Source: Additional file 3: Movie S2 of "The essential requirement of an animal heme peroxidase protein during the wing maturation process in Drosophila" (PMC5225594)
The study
The authors study Cysu, a predicted heme peroxidase of Drosophila melanogaster, using a fly line with a Minos transposon inserted in the gene, RNAi knockdown and a rescue transgene. They examine the wings of adult flies and also measure lifespan.

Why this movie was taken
In Drosophila the wings are still folded when the adult leaves the pupal case (eclosion), and they are normally expanded by haemolymph soon afterwards. The authors filmed young adults in time-lapse to follow the wings over this period. This file shows a Cysu mutant, presumably homozygous for the insertion Mi{ET1}Cysu[MB04819], although the caption does not give the full genotype; a companion movie shows wild type. It is a single colour view of a whole fly, probably taken with a stereomicroscope and colour camera. There is no fluorescent marker, so colours are those of the fly and the lighting. Frame interval, total duration and scale are not stated, and no clock is printed in the frames shown.

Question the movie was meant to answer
How do the shape and size of the wings of a Cysu mutant change in early adult life, and when, if at all, do they differ from wild type?

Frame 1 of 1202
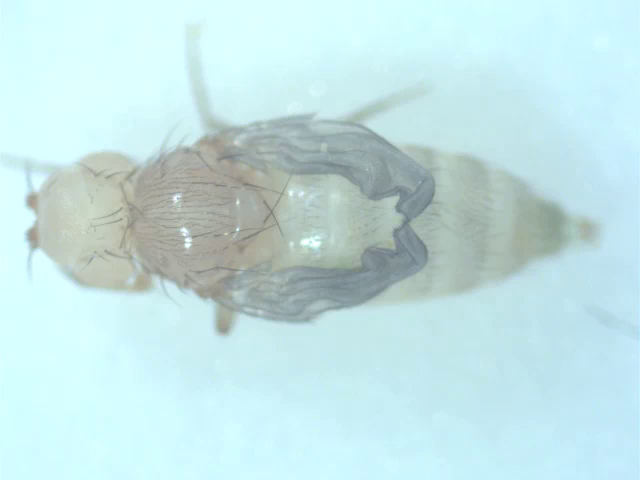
The wing of a fly that has just left the pupal case is a folded bag: two epithelial sheets, dorsal and ventral, each covered by the flexible cuticle it secreted in the pupa. In normal Drosophila, the hormone bursicon, air swallowing and abdominal contraction together drive haemolymph into the wings and flatten the pleats. The epithelial cells then detach, die and are cleared into the thorax, while the two cuticle sheets bond and harden into a dry blade. In other work, knocking down Cysu cups and bends the wing, and wings lacking its hydrogen peroxide source, Duox, have gaps between the two sheets, so Cysu probably cross-links cuticle to bond them [PMC4654585]. The movie can show whether the mutant fails at expansion itself or later, when the blade should stay flat and bonded.

This fly has not yet expanded its wings. Both are narrow, lengthwise-pleated straps with sharply bent tips, ending over the abdomen well short of its end. They look dark probably because folding crowds the wing hairs, one per cell, into a small area. The long, pale abdomen and lightly tinted thorax indicate that tanning is at an early stage. The two wings are similarly folded, and nothing yet distinguishes this mutant from a normal newly eclosed fly.

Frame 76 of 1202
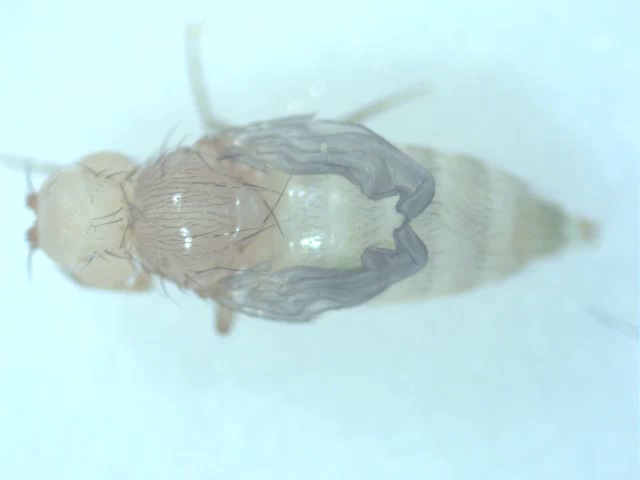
The fly is shown in a single unchanging view, so nothing can be said about whether expansion is under way. Both wings keep every pleat and the same bent tips, and the abdomen and even the legs hold their exact positions, because one photograph is held throughout. The lack of a pumping stroke therefore does not mean that the pump is idle.

The state itself is still useful: the wings remain folded, the abdomen is long and the thorax lightly tinted, as expected of a fly in the first stage after eclosion. Newly eclosed flies often wait before expanding, and in other work the start of expansion can be delayed when the fly is disturbed or confined. How long this mutant waited cannot be read here or compared with wild type.

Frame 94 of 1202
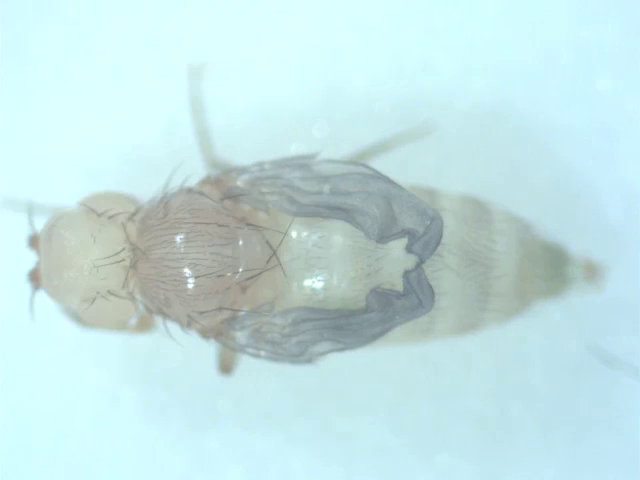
The wings are beginning to lengthen, mainly in their outer halves. Relative to the thorax, the hinge regions have stayed put while both bent tips have moved slightly toward the tail, exposing more abdomen in front of them. This gradient along the blade suggests that the distal folds are starting to open, rather than the whole wing swinging at its hinge, although a small change in tilt could contribute. The lengthwise pleats and the sharp terminal bends remain, so most of the stored area is still folded.

Haemolymph pressure is the likely cause, as in normal wing expansion, but its flow is not visible and the abdomen shows no clear contraction. The fly has not walked: its surroundings shifted with it. If this lengthening continues, the mutant can at least start expansion. So far both wings respond similarly, and this early step says nothing yet about later bonding of the two sheets.

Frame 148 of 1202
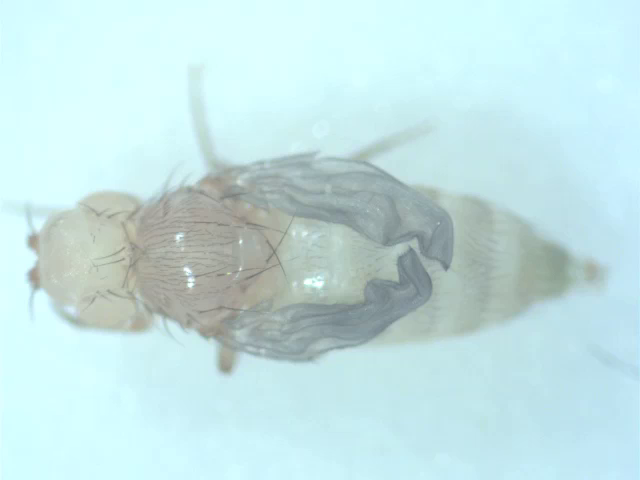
The right wing is unfolding ahead of the left. In the first half of the interval the bent tips still touch at the midline; in the next view they have parted. The right tip has uncurled and now points past its partner toward the tail, while the left end has curled slightly forward and toward the midline. These are two successive photographs, so the speed of the parting is unknown. The tips could have caught on each other and sprung apart, or each could simply have shifted as its folds filled with haemolymph.

The right blade is also slightly broader and paler toward its end, as expected if its folds are opening and its hairs spreading apart. Its terminal bend has opened somewhat; the left remains tightly crumpled. Haemolymph pressure probably drives this, with no obvious abdominal contraction. Contact between the tips might hold one wing back, but in the wild-type companion movie the wing ends also meet at the midline and both wings still open evenly, so contact alone is a weak explanation. A single asymmetric fly cannot tie the difference to Cysu.

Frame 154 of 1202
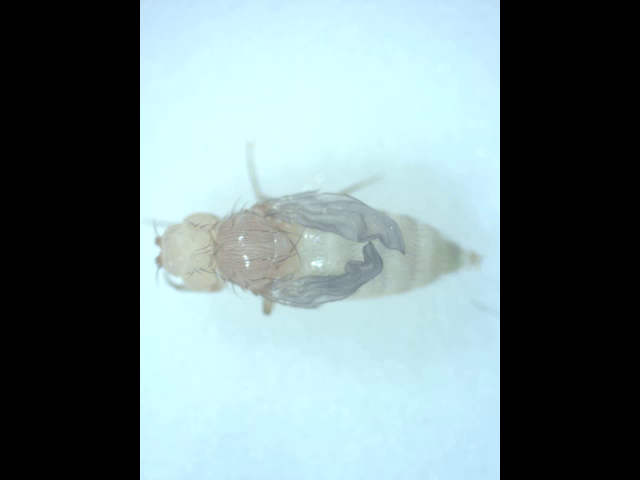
The right wing continues to open on its own. Measured against the body, because the fly looks smaller only through a change in magnification, its outer end has moved a few percent of body length farther over the abdomen. The terminal fold has opened into a somewhat smoother, paler flap, while the left wing keeps the same reach and sharp crumple. This fits a right wing whose folded outer region yields more easily to haemolymph pressure now that the two tips have parted. Unequal filling is also possible.

The abdomen has kept its proportions, so there is still no visible pumping stroke. A curved part beside the left eye, probably a foreleg, sits slightly farther from the head, suggesting small movements in an otherwise stationary fly. The change of view may hide a gap in recording, so the speed of this step is uncertain. Expansion remains partial, and the asymmetry still says nothing specific about Cysu.

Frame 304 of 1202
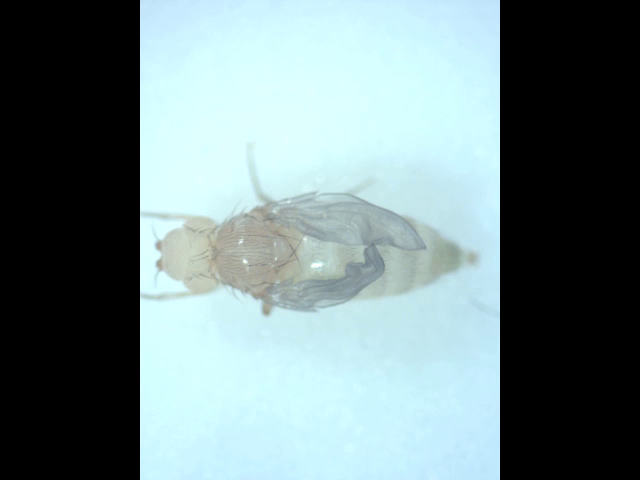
The right wing is now well into expansion, so this mutant can raise enough haemolymph pressure to unfold at least one blade. Its tip advances about 6% of body length toward the tail, mostly in the first half of the interval, then slows. Meanwhile the lengthwise pleats keep smoothing and the blade broadens and turns more translucent, probably as its two sheets stretch and the hairs spread apart. Lengthening therefore slows before flattening is finished.

The left wing stays pleated with its tip sharply crumpled. Since both wings draw on the same body cavity, a local restraint is more likely than weak pumping: its folded tip lies against the right wing's inner margin and may be trapped, though poor inflow at the left hinge is possible. The abdomen shows only tiny, reversible length changes, too small to call pumping. Both forelegs swing forward beside the head and stay there, so the fly is active. Nothing yet tests bonding of the sheets.

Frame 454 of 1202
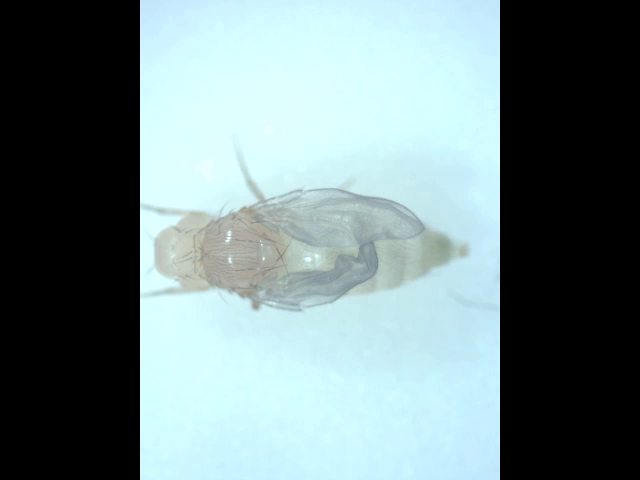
The right wing makes a second step of expansion, mostly in width, after a long near-pause. Through about the first four fifths of the interval its outline barely changes; in the last two views its inner margin fills out, its pointed, inward-curving tip becomes blunter, and the blade widens by roughly two fifths and clears as the remaining pleats smooth. Hinge-to-tip length gains only a few percent, so haemolymph pressure is now probably spreading the blade sideways more than lengthening it. Stepwise opening could reflect bursts of pressure or folds giving way in turn, but the abdomen keeps its proportions and the time between views is unknown, so neither can be chosen.

The left wing is also filling: late on, its inner half turns broader, smoother and paler, which weakens the idea of blocked inflow at its hinge. Its bent tip still presses against the right wing's inner margin, so local restraint remains possible. The head repeatedly tips and returns, showing an active fly. Both mutant wings can inflate; whether their sheets later bond is untested.

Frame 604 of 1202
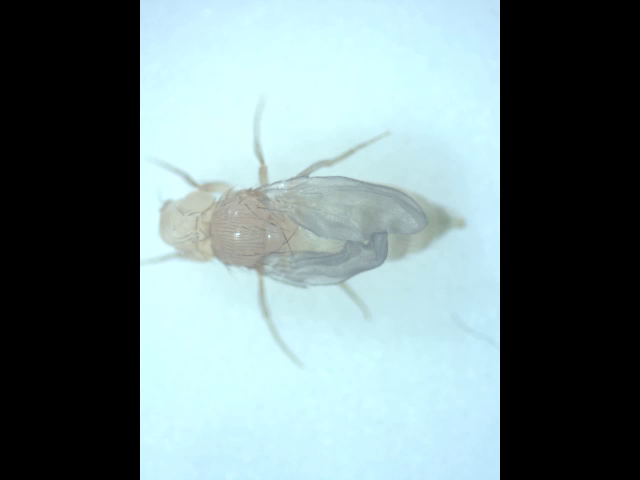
The fly has become much more active, while its wings gain little. The opening stretch repeats one view, so its quiet means nothing; after it the fly spreads its middle and hind legs, shifts its stance, and swings its abdomen toward the right and back. Such movements could help redistribute haemolymph or work the folds loose, but they could equally be walking or grooming, and the abdomen shows no lasting shortening that would indicate pumping.

The right wing barely lengthens; its blade becomes slightly broader and smoother, as if most of its stored area has already opened. The left wing extends a little, yet its outer end remains bent. In one view that end appears just clear of the right wing's margin and has not sprung open, then it touches again. This weakens my earlier idea that trapping alone holds it shut; stiff folds or poor filling of the outer blade are now plausible. The thorax shows no obvious darkening, so the cuticle may still be extensible. No blistering or sheet separation is evident.

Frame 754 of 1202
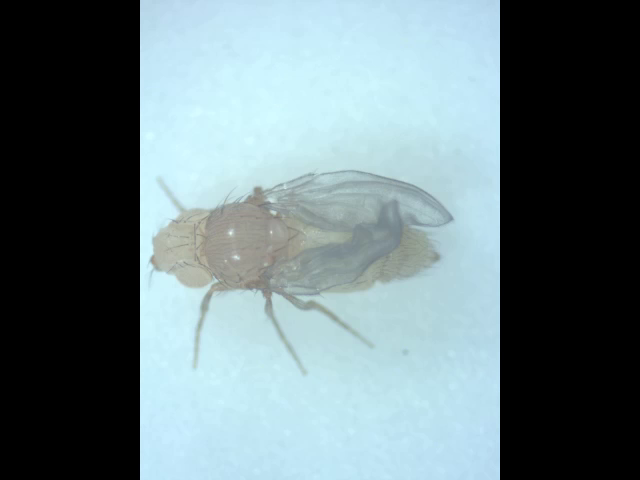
The mutant's wings gain little real length here; what changes most is the fly's posture. For most of the interval it stands almost still while the right wing's rounded end draws into a gentler taper, probably as its last distal curl straightens. Late on, the fly rolls so that its left eye and left legs come into view, and the abdomen becomes blunter and much shorter relative to the thorax. Contraction could do this and raise haemolymph pressure, but downward bending or tilt would look similar.

The right wing now reaches past the abdomen's end, yet its hinge-to-tip length relative to the thorax is nearly unchanged, so the shorter abdomen explains most of that gain. The left wing's middle looks broader, partly because the roll exposes it. Its bent end, now overlapping the right blade, stays folded despite the change of position, which favours stiff folds or poor distal filling over simple trapping. Neither blade shows blisters, and the thorax is not clearly darker, so sheet bonding remains untested.

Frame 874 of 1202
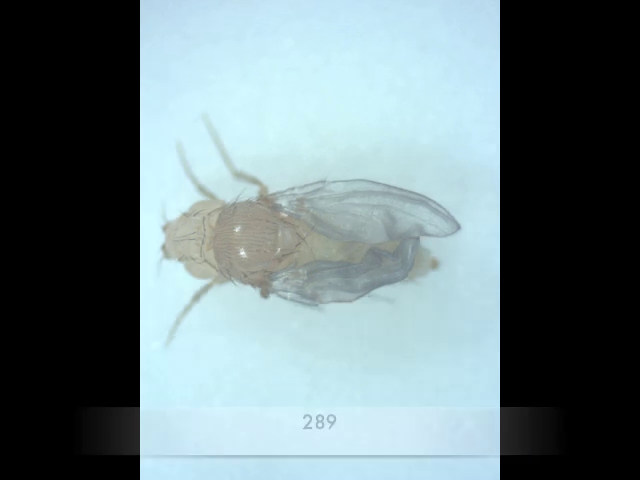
The mutant's wings still do not open fully, and most of the change is again in posture. The abdomen first lengthens until it reaches past the right wing's tip, then becomes short again as the fly rolls the other way and brings its right legs into view. Its end is also blurred, so downward bending explains much of the shortening. This reversibility weakens my earlier suggestion of contraction and gives no evidence of sustained pumping.

The right blade keeps its length and most of its flattened area. The left wing's bent end leaves the right blade's surface and comes to lie along its inner margin, where it stays sharply folded. The left wing's middle looks smoother and slightly more open, although the roll and brighter image contribute. Stiffening of the remaining folds or poor distal filling could explain this stall. The thorax is not clearly darker, and no sheet separation is evident. A printed 289 is probably an image number, and some images seem held, so pauses and jumps may not reflect true speeds.

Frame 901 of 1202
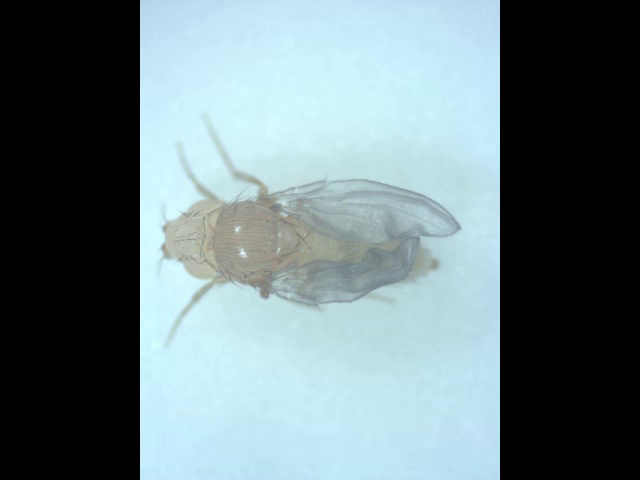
The mutant shows no visible change. Both wings keep the same outline, with the right blade largely flat and the left still sharply folded at its end, and the abdomen and legs hold their exact positions. Even an active fly standing quietly would usually shift a leg, an antenna or the abdomen, so this is probably one image held while the printed 289 fades away. The number may be an image count or an elapsed time, and nothing here decides which.

This stillness therefore cannot be read as the end of expansion or as stiffening of the cuticle. The state itself remains informative: one wing is mostly open and the other stalled distally, with no blister or visible separation of the sheets. Whether the two sheets bond and the blades stay flat is still untested.

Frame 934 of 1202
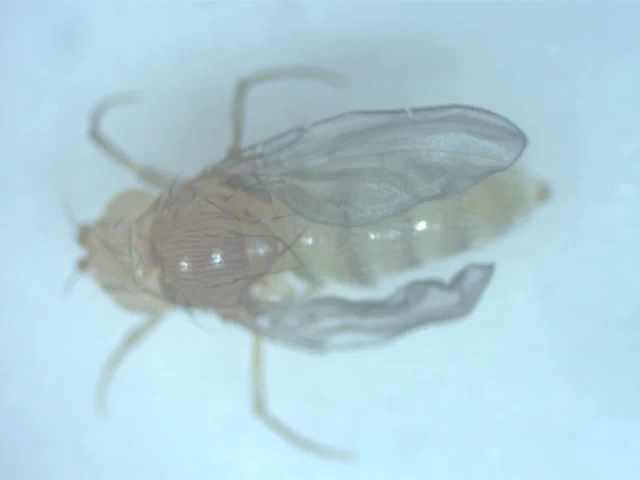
The left wing's outer fold now appears set, or at least self-supporting, rather than held by its neighbour. By the end of the interval the whole wing stands clear of both the right blade and the abdomen, yet its end stays bent and wavy. This tells more strongly against my trapping idea than the earlier brief separation did. Early stiffening of the folded cuticle or poor distal filling remain likely, and neither can yet be tied to Cysu.

The right blade keeps its length relative to the thorax, but its end is rounder and the blade slightly broader. This difference is already present after the jump in magnification, so it arose during a probable recording gap or reflects viewing angle. What happens afterwards is mainly postural: the fly shifts its stance and legs, and the left wing swings outward and looks narrower, probably by tilting. The abdomen shows no pumping stroke. Darker bands on it and a browner thorax could mean tanning, though focus and exposure changed. No blister is evident.

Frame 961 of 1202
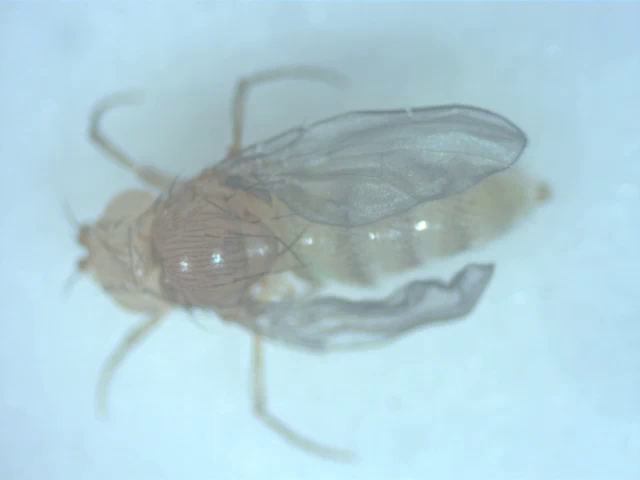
The mutant shows no change, because one photograph is held throughout: the left wing keeps the same bends at its free end, the right blade stays broad and largely flat, and even the legs, antennae and abdomen hold their positions. The missing pumping stroke therefore does not show that haemolymph has stopped opening the wings, and the stillness adds nothing to the case for stiffened folds.

What this state does show is that the left wing keeps its crumple with nothing touching its outer half. Set cuticle would do this, but so would soft cuticle that is no longer under pressure, and a still view cannot separate the two. Neither blade shows a blister, so bonding of the two sheets remains untested.

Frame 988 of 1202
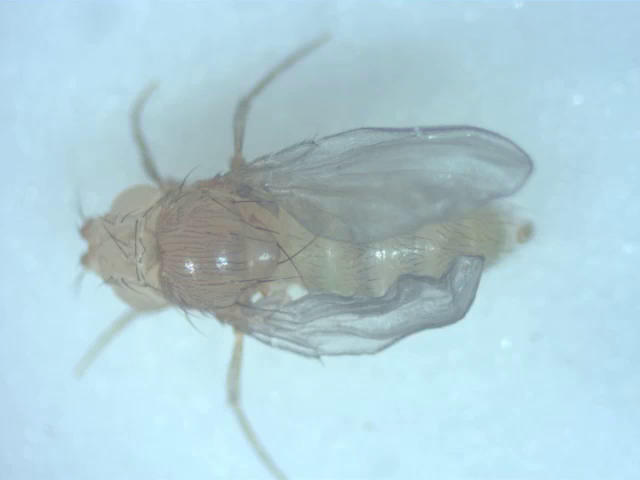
The left wing moves as one piece without unfolding. In an abrupt change of stance, the fly brings it from its outward tilt back alongside the abdomen, its bent end now over the abdomen's edge, and nothing moves afterwards. The blade looks much broader, but its length is little changed and the same lengthwise pleats, scalloped inner margin and terminal bend remain. It has therefore probably turned its flat side into view rather than filled with haemolymph, which supports tilting as the cause of its earlier narrowness. Keeping its crumple through this swing fits stiffened folds, though soft, unpressurised cuticle could be carried along too.

The right blade keeps its length and stays broadly flat; its softer surface detail is probably focus and angle, not sheet separation. The thorax is no darker and the abdominal bands look fainter, which weakens my earlier suggestion of tanning. With the abrupt step and the exact stillness after it, the timing of any stiffening stays open, and so does bonding.

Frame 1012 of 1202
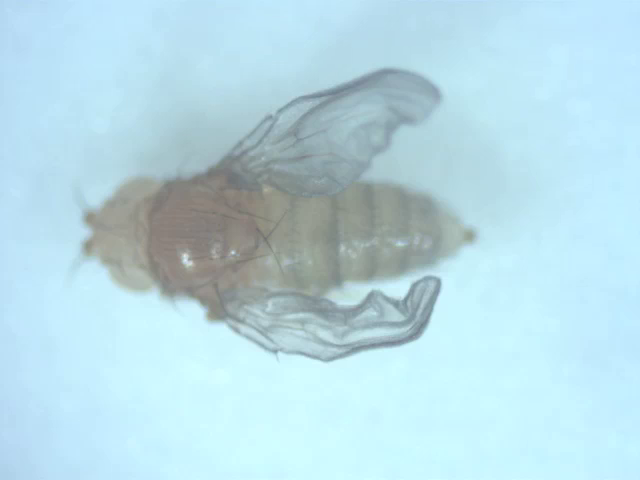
The right wing has lost part of the flatness it had gained, the first sign that this mutant may fail to keep a blade expanded. In one abrupt step it goes from broad and smooth to swung outward, with its trailing margin puckered and deeply notched and its tip curling inward. The leading edge stays an even arch, probably because its thick veins brace it. Tilt could explain the slight shortening, but hardly the notch. Sheets that never bonded or stiffened could sag once haemolymph pressure fell or the cuticle dried; damage from grooming or handling is also possible. Loss of Cysu cross-linking is a guess.

The left wing keeps the same bends and relative length, so its crumple is stable. A browner thorax and darker abdominal bands favour tanning, despite altered focus and exposure. The step probably hides a recording gap, and afterwards the fly is motionless with no legs visible, perhaps tucked under, so the collapse cannot be timed.

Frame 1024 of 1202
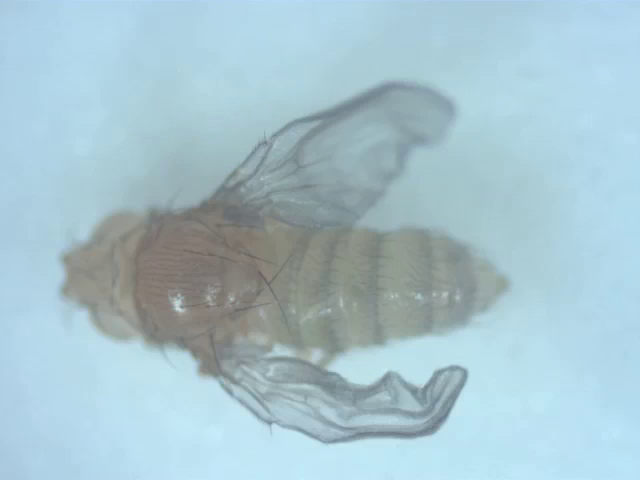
The mutant's wings keep their deformed shapes, so neither reinflation nor further collapse is evident. Allowing for a rise in magnification of about a tenth, both blades keep their length relative to the thorax. The right trailing margin still has its notch and incurved tip, so the lost flatness persists in this second view, which makes a passing tilt a less likely explanation. Its puckers look softer, but that part of the wing is out of focus. The left wing swings several degrees away from the abdomen, carrying every scallop and its terminal bend with it, which again fits folds that have set, though unpressurised soft cuticle could also be carried along.

The head looks longer and its front has changed shape, probably because the fly has tipped it. The abdomen keeps its proportions, giving no sign of pumping. Sharper abdominal bands and hairs come with altered focus and exposure, so they do not show further tanning. The changed view may hide a recording gap, leaving the timing of the collapse open.

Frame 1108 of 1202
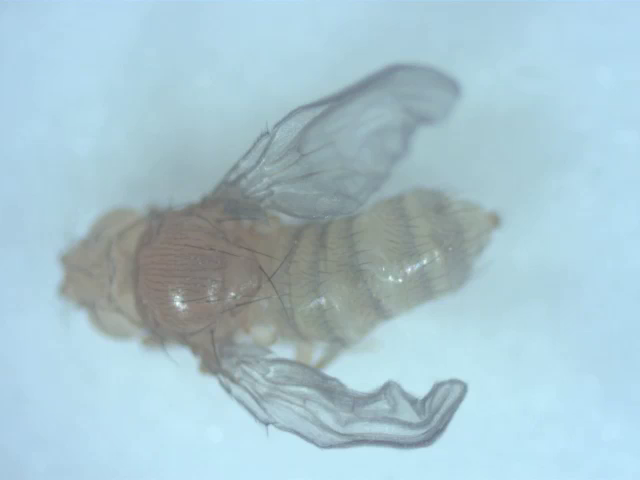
The fly bends its abdomen to the right while head and thorax stay in place, and this posture does nothing to reopen the wings. The abdomen swings in two steps, a small one and then a larger one. It keeps its length, crowding its segments on the right side and spreading them on the left, so this is muscular bending rather than the shortening expected if it were pumping haemolymph. Grooming or a shift of balance could explain it.

Both wings tilt slightly outward in the same steps. The left carries every scallop and its terminal bend unchanged, more evidence that its folds have set. The right keeps its curled tip and uneven trailing margin; the notch looks shallower, but its length is unchanged, so angle and focus probably account for that. The sheets show no blister.

Each still is held for about thirty frames, so the abruptness of these steps says nothing about the fly's true speed. The printed number has risen from 289 to 307 over seven new stills, so it does not simply count the pictures shown. The thorax is no darker.

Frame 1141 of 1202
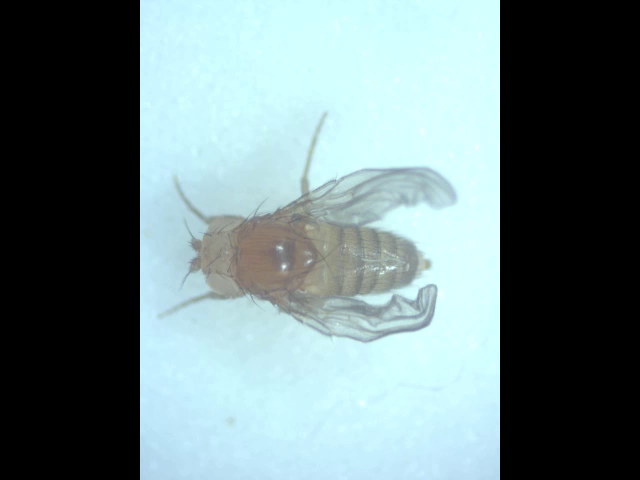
The mutant's wing defect persists as the rest of its cuticle appears to mature. The thorax is a deeper red-brown and the abdominal bands are darker even though the background is brighter, which makes tanning more convincing than in earlier views. The abdomen is straight and roughly a quarter shorter relative to the thorax. Loss of swallowed air, fluid or waste could compact it, though tilt may contribute; the wild-type companion fly also shortens as it tans, so this looks like ordinary maturation. A dark patch shows at the rear midline of the thorax, where the tanned wild-type fly has one too.

The right blade keeps nearly its relative length but is narrower, with lengthwise furrows and a curled tip. Further sagging of sheets that never stiffened flat is possible, though this wing may simply be more tilted. The left keeps its scallops and terminal bend, fitting folds now hardened in place. No blister is visible, so failed bonding remains a guess.

All of this arrives in one jump, probably a recording gap, and the stillness afterwards is one held image, so the pace of the change is unknown.

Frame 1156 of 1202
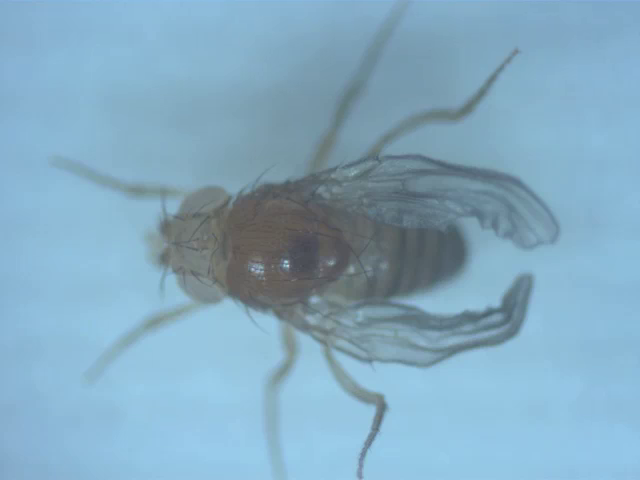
The mutant now stands with all six legs spread, but its wings remain misshapen, so ordinary leg use has returned without any recovery of the blades. Allowing for a magnification rise of about half, both wings keep roughly their length and width relative to the thorax, giving no sign of reinflation or further shrinkage. The right wing comes back over the side of the abdomen with its tip still curled inward and its outer trailing margin crimped, so the sagging I suggested last time has not visibly progressed. The left keeps its sharp terminal bend; its inner scallops look shallower, which could reflect viewing angle or a little remaining flexibility.

Persistence across stances favours cuticle hardened in a folded shape, though failed bonding of the sheets is still a guess. The abdomen looks shorter, but its blurred end suggests downward bending. Dimmer lighting prevents judging further tanning. The change is one jump, probably a recording gap, followed by what is probably a held image.

